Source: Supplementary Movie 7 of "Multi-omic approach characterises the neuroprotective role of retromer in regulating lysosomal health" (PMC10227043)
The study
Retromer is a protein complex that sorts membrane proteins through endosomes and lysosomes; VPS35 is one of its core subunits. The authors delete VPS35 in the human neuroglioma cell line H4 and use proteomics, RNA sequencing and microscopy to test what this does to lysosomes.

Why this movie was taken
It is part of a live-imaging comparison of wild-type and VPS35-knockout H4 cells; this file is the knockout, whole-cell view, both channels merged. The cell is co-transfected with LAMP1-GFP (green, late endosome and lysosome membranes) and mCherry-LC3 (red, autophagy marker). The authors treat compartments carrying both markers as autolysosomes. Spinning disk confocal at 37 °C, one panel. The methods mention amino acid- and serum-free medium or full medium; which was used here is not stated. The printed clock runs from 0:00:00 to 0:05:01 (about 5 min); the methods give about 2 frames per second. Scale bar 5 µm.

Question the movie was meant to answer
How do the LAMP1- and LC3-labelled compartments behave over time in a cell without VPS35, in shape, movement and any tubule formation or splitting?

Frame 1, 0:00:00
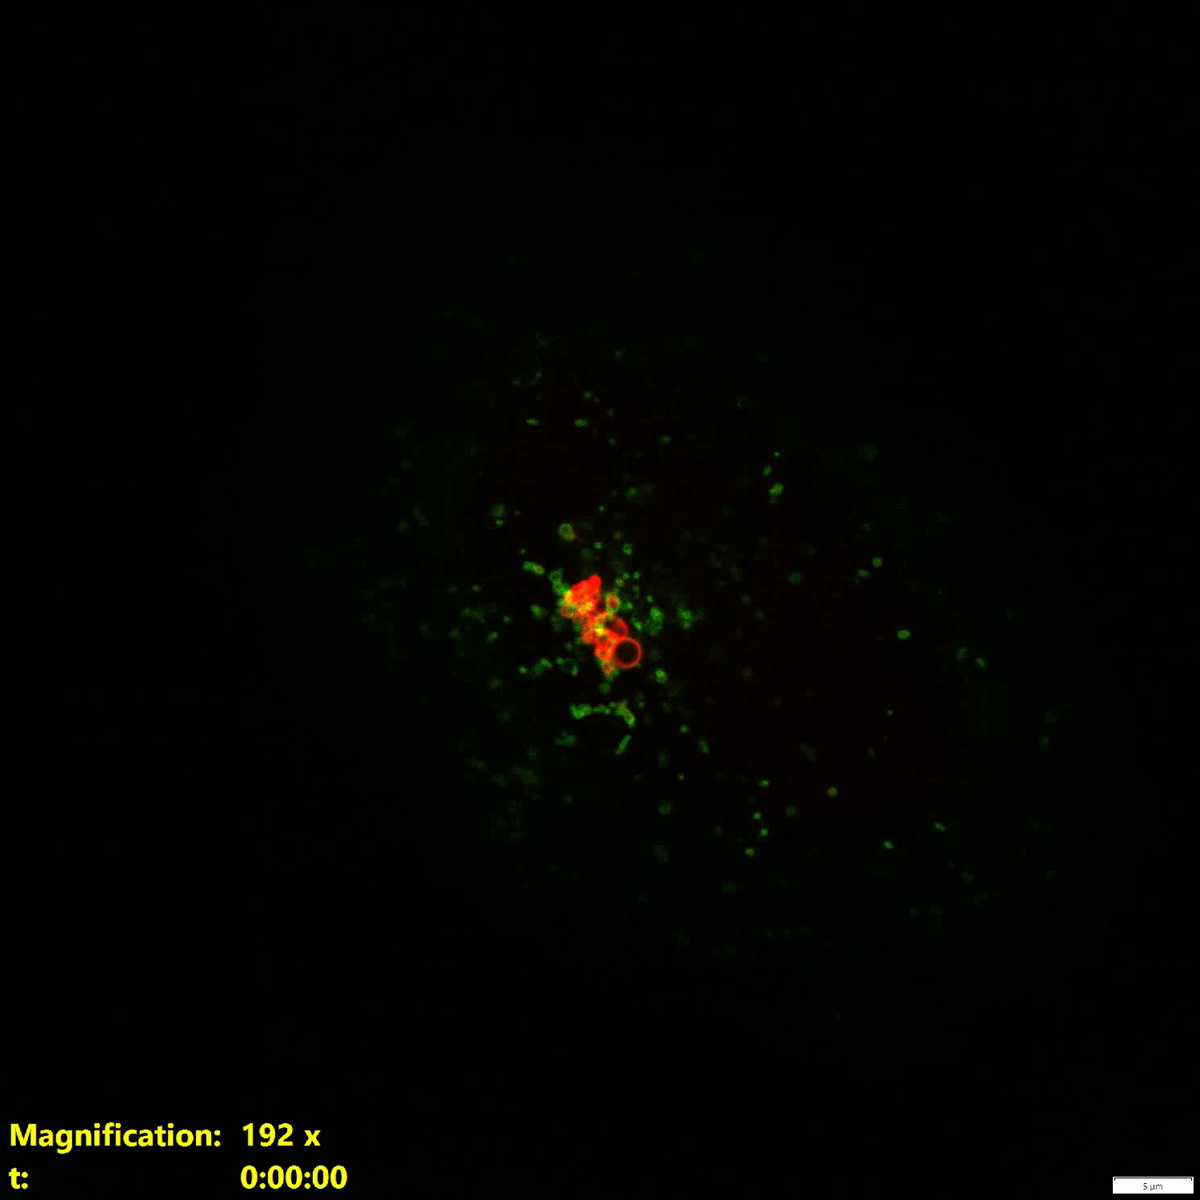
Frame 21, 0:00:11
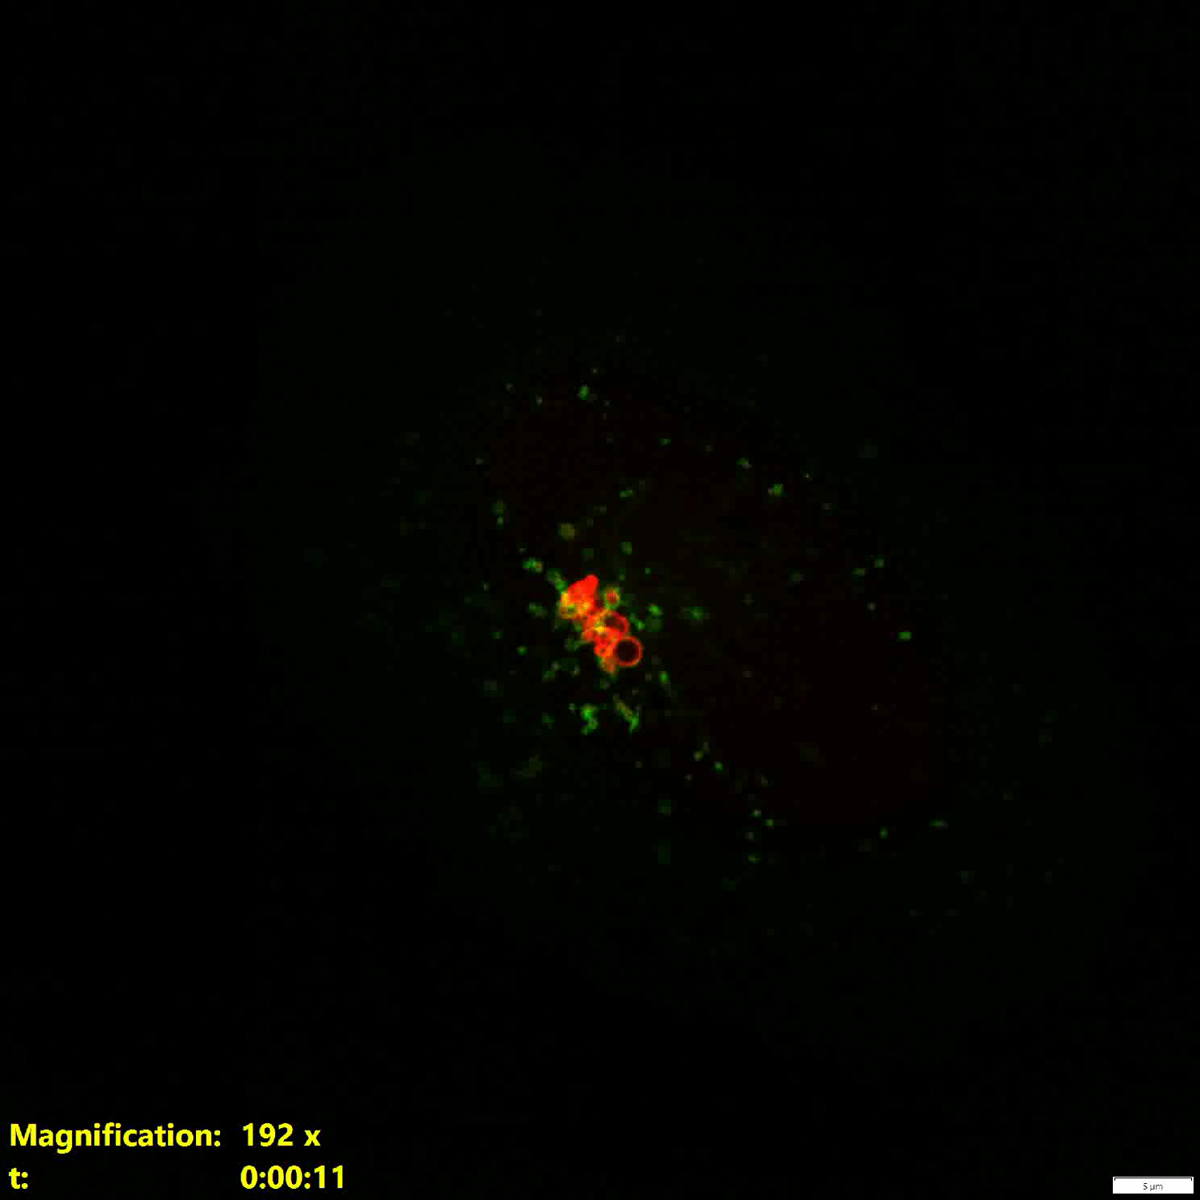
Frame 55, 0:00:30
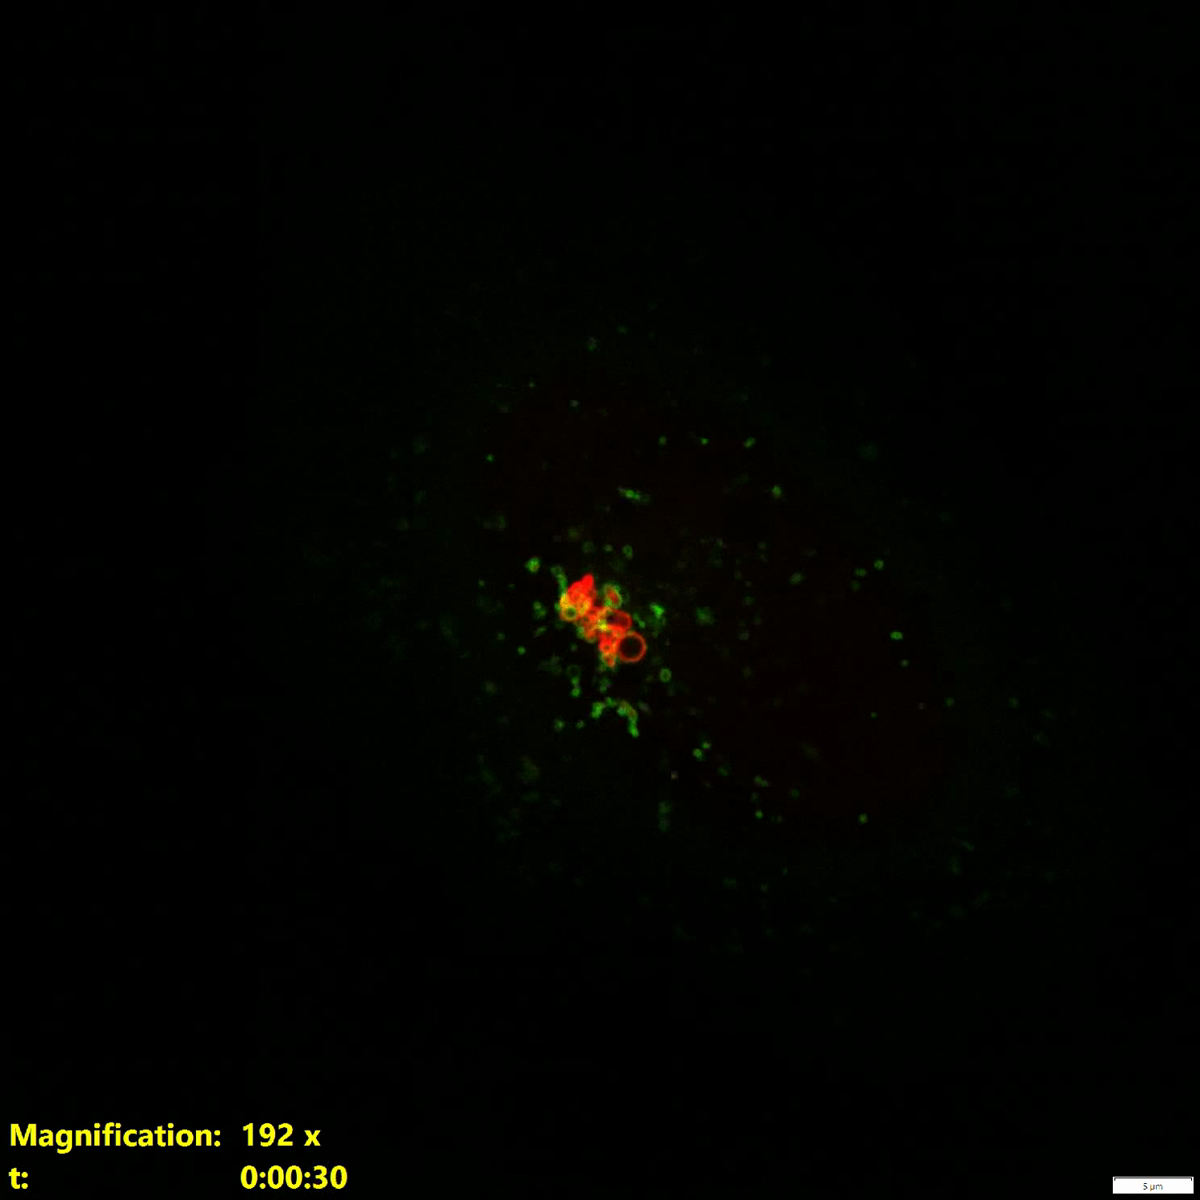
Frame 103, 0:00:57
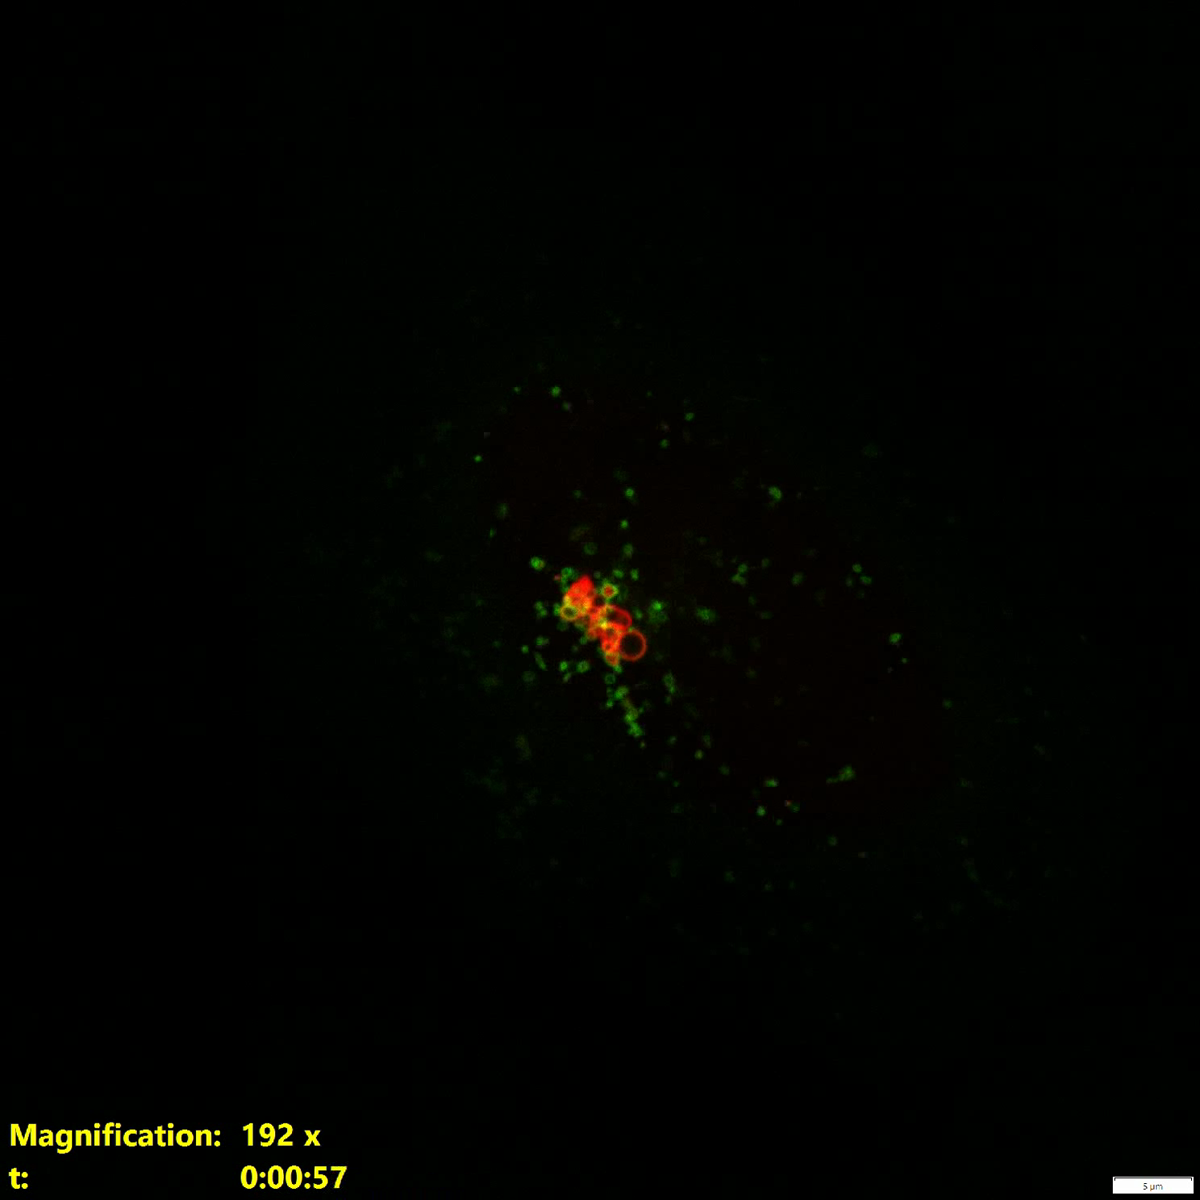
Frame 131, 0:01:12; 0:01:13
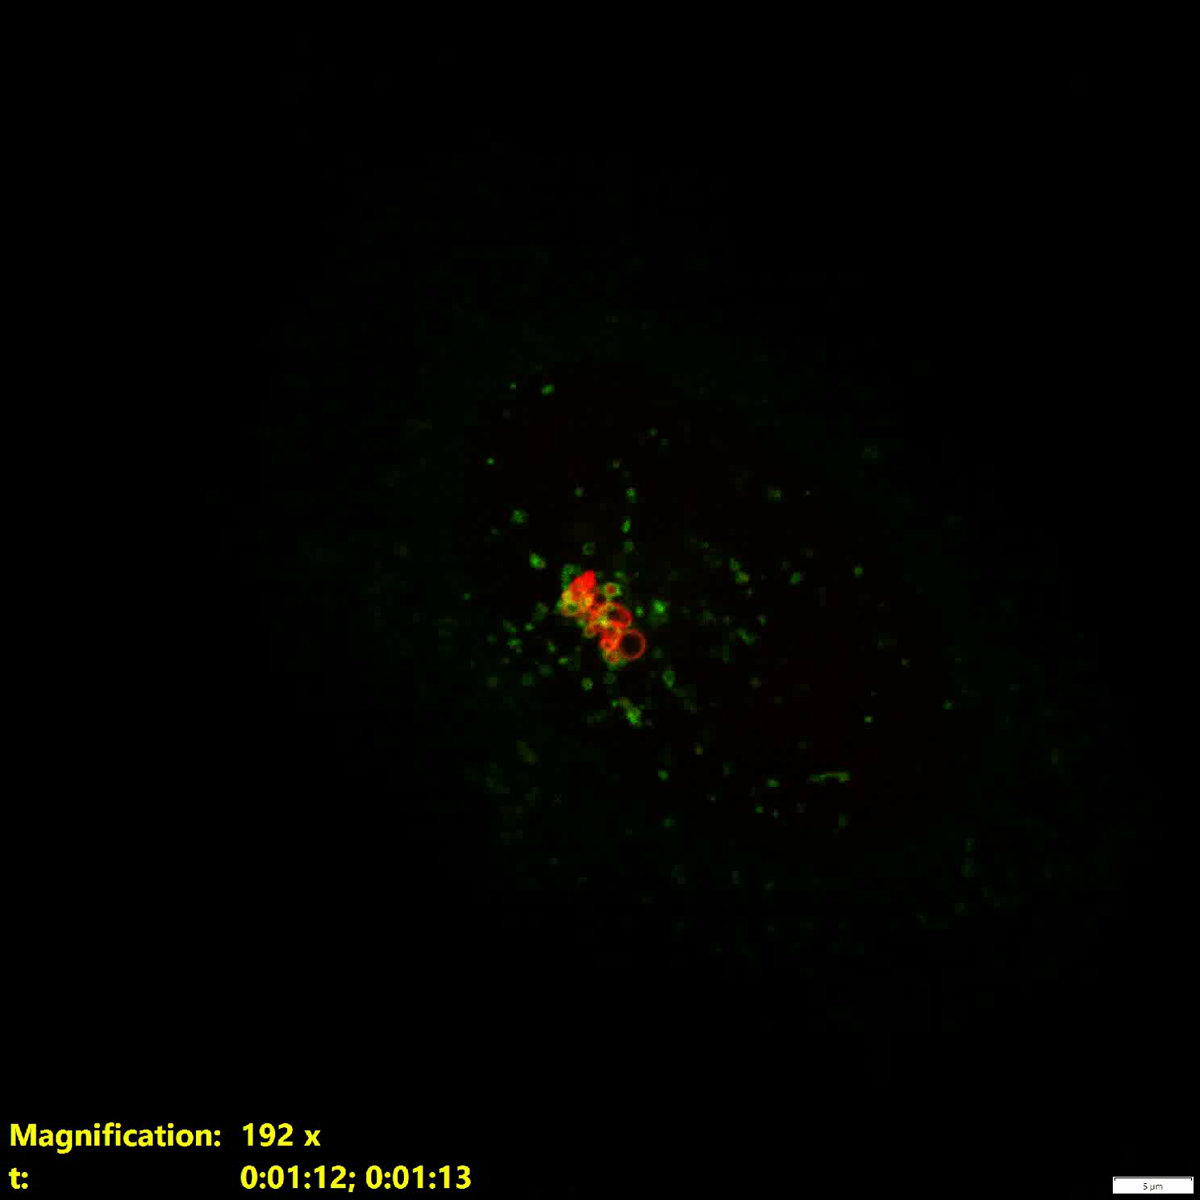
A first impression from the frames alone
A nearly 2 µm hollow vesicle keeps a strong LC3 rim and a weak, complete LAMP1 ring for five minutes. Seen: LC3 marks a smooth rim around an empty-looking lumen, LAMP1 on the same rim is weak, and the vesicle stays intact and about the same size. Established: LC3 can be attached to single membranes of stressed or swollen endolysosomes, and a mature autolysosome usually loses its inner-membrane LC3. Inference: loss of VPS35 may leave swollen endolysosomes that recruit LC3 directly, in which case the authors' double-marker criterion would mix two kinds of organelle. A single cell, overexpressed LC3 and unknown medium leave this open.

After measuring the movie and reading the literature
Hollow LC3-rimmed vesicle in one VPS35-knockout cell
In the one knockout cell filmed, a single dark-centred vesicle about 2 µm wide kept a rim of the autophagy marker LC3 for five minutes with a fainter lysosome-marker ring on the same edge, but the movie cannot say how the LC3 got there or whether losing VPS35 caused it.

First, what is missing. Deciding how LC3 reached this membrane needs a membrane count by electron microscopy and ATG16L1/FIP200 genetics with endogenous LC3. None can be run here, and the wild-type comparison, the one control available, went partly against a knockout-specific reading.

The vesicle itself is real: one, in the one knockout cell filmed. In the LC3-only copy it is a smooth circle, about 1.7 µm between rim peaks and 2.0 µm to the outer edge, intact for five minutes. The rim fades by about 60%, as does the whole red channel, so bleaching explains it. Its centre is nearly empty; the faint red there fits rim blur only if axial blur is broad, so slight luminal signal is possible.

LAMP1 lies on the same contour. Motion-corrected averages show it in 12 of 12 sectors in the first minute, about three times the interior and weaker than neighbouring lysosomal signal. It held steady while red fell, so it is not bleed-through. The first reader's 'weak for five minutes' fails in the second half: from about frame 301 LAMP1-rich bodies press on the ring.

A rim of LC3 and LAMP1 around a clear lumen fits direct conjugation to a swollen endolysosome. It equally fits a swollen autolysosome or amphisome with LC3 on its limiting membrane. The 15-30 nm offset between markers is below resolution.

In the single wild-type cell, the large tubulating autolysosome is filled with mCherry (by eye), unlike this vesicle. But another wild-type body is a persistent 1 µm ring with both markers. One cell per genotype cannot show dependence on VPS35.

The authors print this same vesicle in Fig. 7d, beside an arrowed 'abortive carrier', under the heading of autolysosomes. Their knockout lysosomes gain LC3B and GABARAPs, but also the cargo receptors SQSTM1 and NBR1, which suits autophagic material. Their BSA-gold result that swollen compartments are endocytic, and later work tying VPS35 loss to lysosome-damage responses and non-canonical LC3 puncta, keep direct conjugation open. Supplementary Figs 1 and 10 were read as legends only.

I judge a swollen autolysosome or amphisome most likely (40%), direct conjugation next (25-30%), an incompletely fused autophagosome third (20%). Seen: one hollow, double-marked, lasting vesicle. Untested: how LC3 got there, and whether losing VPS35 matters. The picture is already in the paper; only the question is added.

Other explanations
1. Direct LC3 lipidation on a swollen single-membrane endolysosome (CASM, the first reader's reading), about 25-30%. For: LC3 on a LAMP1-positive rim with a clear lumen; BSA-gold shows the swollen knockout compartments are endocytic (paper text); LC3 on stressed lysosomes is established; VPS35-KO cells have more Gal3 on chemically damaged lysosomes. Against: 1 ring in 1 wild-type cell; cargo-receptor enrichment points to autophagic material; no direct test.

2. Large autophagosome not fully fused, with LAMP1 from fusing or closely pressed lysosomes, about 20%. For: LC3 strong and LAMP1 weak early, LAMP1 bodies abutting later. Against: LAMP1 in 12 of 12 sectors already in frames 1-115; large size. Displayed cytosol is 0-3 grey levels, so a dark lumen does not test it.

3. Overexpressed LC3 coating something else, such as a lipid droplet or aggregate surface, about 10%. For: very bright mCherry clump in a transfected cell. Against: LAMP1 on the same contour.

4. Display, bleed-through or saturation artefact as the cause of the ring: essentially excluded.

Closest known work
Nearest: PMC10227043 (source; passages and Figs 3, 7 opened). Same vesicle shown; swollen endolysosomes and LC3/GABARAP enrichment reported; read as failed autolysosome reformation. Left as new: only the question whether the LC3 was attached directly to a single membrane, which is untested.

PMC11706607 (passages opened): VPS35-KO HeLa/Huh7 show raised Gal3 and ubiquitin after LLOMe; the discussion links retromer to LC3 puncta under non-canonical triggers; CASM inducers mis-sort GLUT1. Same: retromer loss, lysosomal stress, membrane atg8ylation. Different: the retrieved passages do not describe large LC3-rimmed vesicles in unstressed KO cells, and much tests the reverse direction. It already puts the retromer-CASM connection in print.

PMC5770787 (passages opened): VPS29/VPS35-KO HeLa, Rab7 hyperactivation, impaired mitophagosome formation. Same knockout, different process.

PMC11361636 (passages opened): CASM review; general mechanism.

Abstracts only: PMC10561555, PMC10791558, PMC9082624, PMC12128658, PMC11734622 (ATG8 or LC3 on stressed lysosomes or other single membranes); PMC10848721 (VPS35 D620N and LRRK2 at lysosomes).

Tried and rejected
LAMP1 ring as red bleed-through: rejected.

LC3 fade as loss from the membrane: not needed, whole channel fades similarly.

LC3/LAMP1 radial offset as a membrane count: rejected, below resolution.

Dark lumen as a test against autophagosome: rejected, displayed cytosol is near zero.

Knockout-versus-wild-type contrast: not upheld. The ring detector gave 8 wild-type hits in 4 sampled times, 7 faint and apparently false (rim 11-14 or below) and 1 real near (733,480); in the knockout it gave 4-7 hits per time, always including the large vesicle, the rest with shallow centres (0.34-0.69) and some possibly gaps between touching bodies. The wild-type ring has lumen/rim about 0.5 at radius about 8 px; an empty shell gives 0.50 only at the broadest blur and 0.35 at sigma 5, so it may be empty or part-filled.

Automatic centre/rim values for the wild-type bodies are unreliable: centring was pulled by bright LAMP1 spots; the filled lumen of body A is judged by eye.

Movie 10 was already decoded in /data although I had opened my five; one frame was drawn in a check and not used as evidence.

